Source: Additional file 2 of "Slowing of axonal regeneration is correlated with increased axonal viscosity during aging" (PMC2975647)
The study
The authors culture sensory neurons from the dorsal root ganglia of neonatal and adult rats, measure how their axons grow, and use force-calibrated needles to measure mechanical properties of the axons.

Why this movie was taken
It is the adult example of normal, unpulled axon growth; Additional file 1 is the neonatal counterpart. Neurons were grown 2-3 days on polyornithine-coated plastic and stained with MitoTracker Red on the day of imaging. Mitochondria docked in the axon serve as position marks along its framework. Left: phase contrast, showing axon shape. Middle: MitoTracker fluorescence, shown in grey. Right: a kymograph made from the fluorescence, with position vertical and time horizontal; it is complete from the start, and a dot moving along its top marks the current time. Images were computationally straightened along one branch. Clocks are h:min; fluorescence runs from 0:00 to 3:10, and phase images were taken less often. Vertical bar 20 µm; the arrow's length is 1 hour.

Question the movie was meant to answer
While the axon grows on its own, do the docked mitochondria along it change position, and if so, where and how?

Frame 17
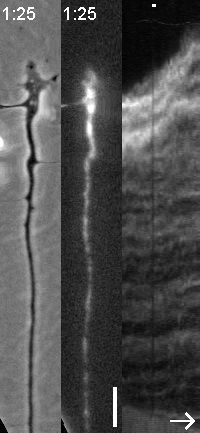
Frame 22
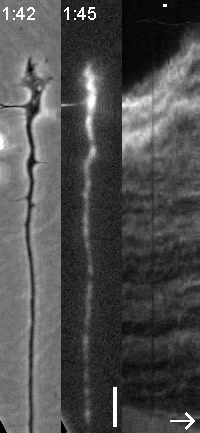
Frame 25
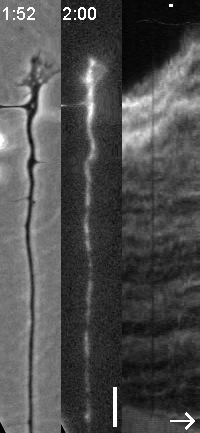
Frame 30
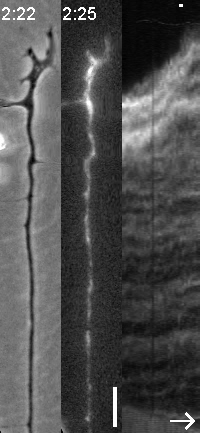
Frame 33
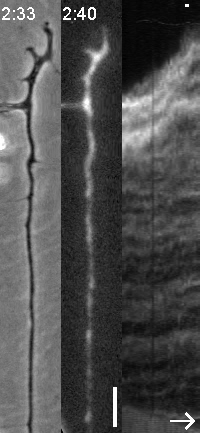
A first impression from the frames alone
Shaft mitochondria creep forward together inside an outline that stays fixed, and only for a limited period. Seen: beads and the dark gaps between them move forward together by about 4-6 µm, nearly all between about 1:25 and 2:55. Shaft bends and side-process bases keep their places. Established: motor-driven runs are fast and individual, so slow shared drift over about 100 µm points to movement of the framework carrying docked organelles. Inference: the cytoskeleton slides forward relative to a membrane and adhesions that stay pinned, so docked mitochondria and surface landmarks report different motions. The quiet start and the late pause suggest that bulk advance is episodic rather than a constant property of the axon.

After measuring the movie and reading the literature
Adult axon's mitochondria creep forward; timing is uncertain
In the one adult nerve fibre filmed, mitochondria along about 90 µm of the shaft drifted forward together by about 6 µm, but whether they did so in a burst depends on how the images are aligned, and nothing shows that they slid inside a fixed outer membrane.

As a sensory axon grows, mitochondria docked along its shaft can reveal whether the internal framework stays put or moves. The first reader saw shaft mitochondria in an adult axon creep forward together, inside a fixed outline, and only for a limited time. The three parts fare differently, and all rest on one adult axon.

The tests that the stronger claims need come first. Sliding past the membrane needs a membrane marker, and none was used. A limited period needs a stable reference in the fluorescence channel, and the movie lacks one. As displayed, the shaft moves at 0.04 µm/h before 1:20 and 3.87 afterwards. Against the shaft's own fluorescence outline it moves at 2.05 then 2.46, with no burst; against a bead at the base, 2.09 then 5.34; against a side branch, a quiet or backward start and then 4.10. Three of four references show a speed-up, but only two show a quiet start. The cause is imperfect alignment: the phase border is still from 0:00 to 0:27 while the fluorescence border shifts, and the fluorescence outline slips back 2-3 µm by 1:05. Refocusing falls at the apparent onset, and the late pause is about four frames. The one neonatal axon has no quiet start.

The shared creep itself is real. Three of four shaft windows, covering 90 µm, advanced 6.7, 5.7 and 6.5 µm, and the authors' kymograph shows the same bands. The fourth, just behind the junction, did not move, although the same method recovered artificial 6 µm shifts there. That is against simple stretching, unless merging bands misled the tracker. The neonatal axon also drifts forward. The paper already reports this bulk advance and plots it against distance.

The fixed outline is partly wrong. Both clear spurs stay within about 1-1.5 µm, but the bends flatten strongly after 2:22, so the shaft straightens. Stored slack is too small to explain the drift (inference). At the spurs the mitochondria did not clearly move either, so slip past the surface was not seen.

The simplest account is bulk flow of the framework, perhaps faster as the tip sped up. A growing pull from the tip would link flow and straightening, but force was not measured. Earlier work, as cited in PMC3823856 and PMC6275320, found beads and branch points moving with mitochondria, and the review notes that bulk-advance rate often departs from tip speed. What is left as new is small: a possible speed-up and fixed spurs in one axon. A substrate mark in the fluorescence channel and membrane-bound beads would settle it.

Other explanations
1. Near-uniform drift whose early part is hidden by registration error: about 50%. FOR: border and outline shifts; 2.05 then 2.46 µm/h against the outline; refocus at the onset. AGAINST: bottom-bead and side-branch references keep a speed-up, though both may move themselves.
2. The whole drift is a registration artefact: about 5%. AGAINST: after 0:20 the side-branch base stays within about ±2 px while bands move 12-14 px; the bottom bead moves the other way.
3. Framework sliding inside a pinned membrane (first reader): about 20%, untested. FOR: 2 of 2 spurs stay within about 1-1.5 µm. AGAINST: at the spurs (rows 170-230) and near the bottom spur, mitochondria show no clear forward slip. Bends are shapes, not material points, and they flatten. No membrane marker was used.
4. Slack taken up as bends flatten: below 5% as the main source; the bend near row 225 stores about 0.3 µm of extra length (inference).
5. Individual motor-driven runs: below 5% for the shared drift.

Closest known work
Nearest: PMC2975647 (source; opened): same axon, same bulk advance; no time course stated.
PMC5544698 (opened, passages): microtubules, phase-dense material and docked mitochondria move forward in bulk, fastest near the growth cone; different species.
PMC3823856 (opened, passages): docked mitochondria mark the framework in Drosophila; cites branch points and bound beads moving forward with mitochondria (opposite to the pinned reading); mitochondria keep advancing when growth cones briefly pause.
PMC6275320 (review; opened, passages): same on beads and branch points; bulk-advance rate rarely matches growth-cone rate over 10-min intervals.
PMC11524947 (abstract only): bulk flow as active fluid.
Left as new: only a possible speed-up over tens of minutes, and fixed spurs, in 1 adult axon; neither is secure.

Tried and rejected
Tracking in 40-px windows: jumps between neighbouring beads, so 60-180 px windows were used. Direct fluorescence-to-phase outline matching: hit the search limit. A full two-axis registration correction: rough, because the border is one straight edge. Phase tip speed: late picks hit the search limit. Neonatal scale bar failed at first, repeated in a check. Neonatal fluorescence side-branch positions switched features and were not used. Earlier reliance on the bottom bead alone as reference was dropped after a check.

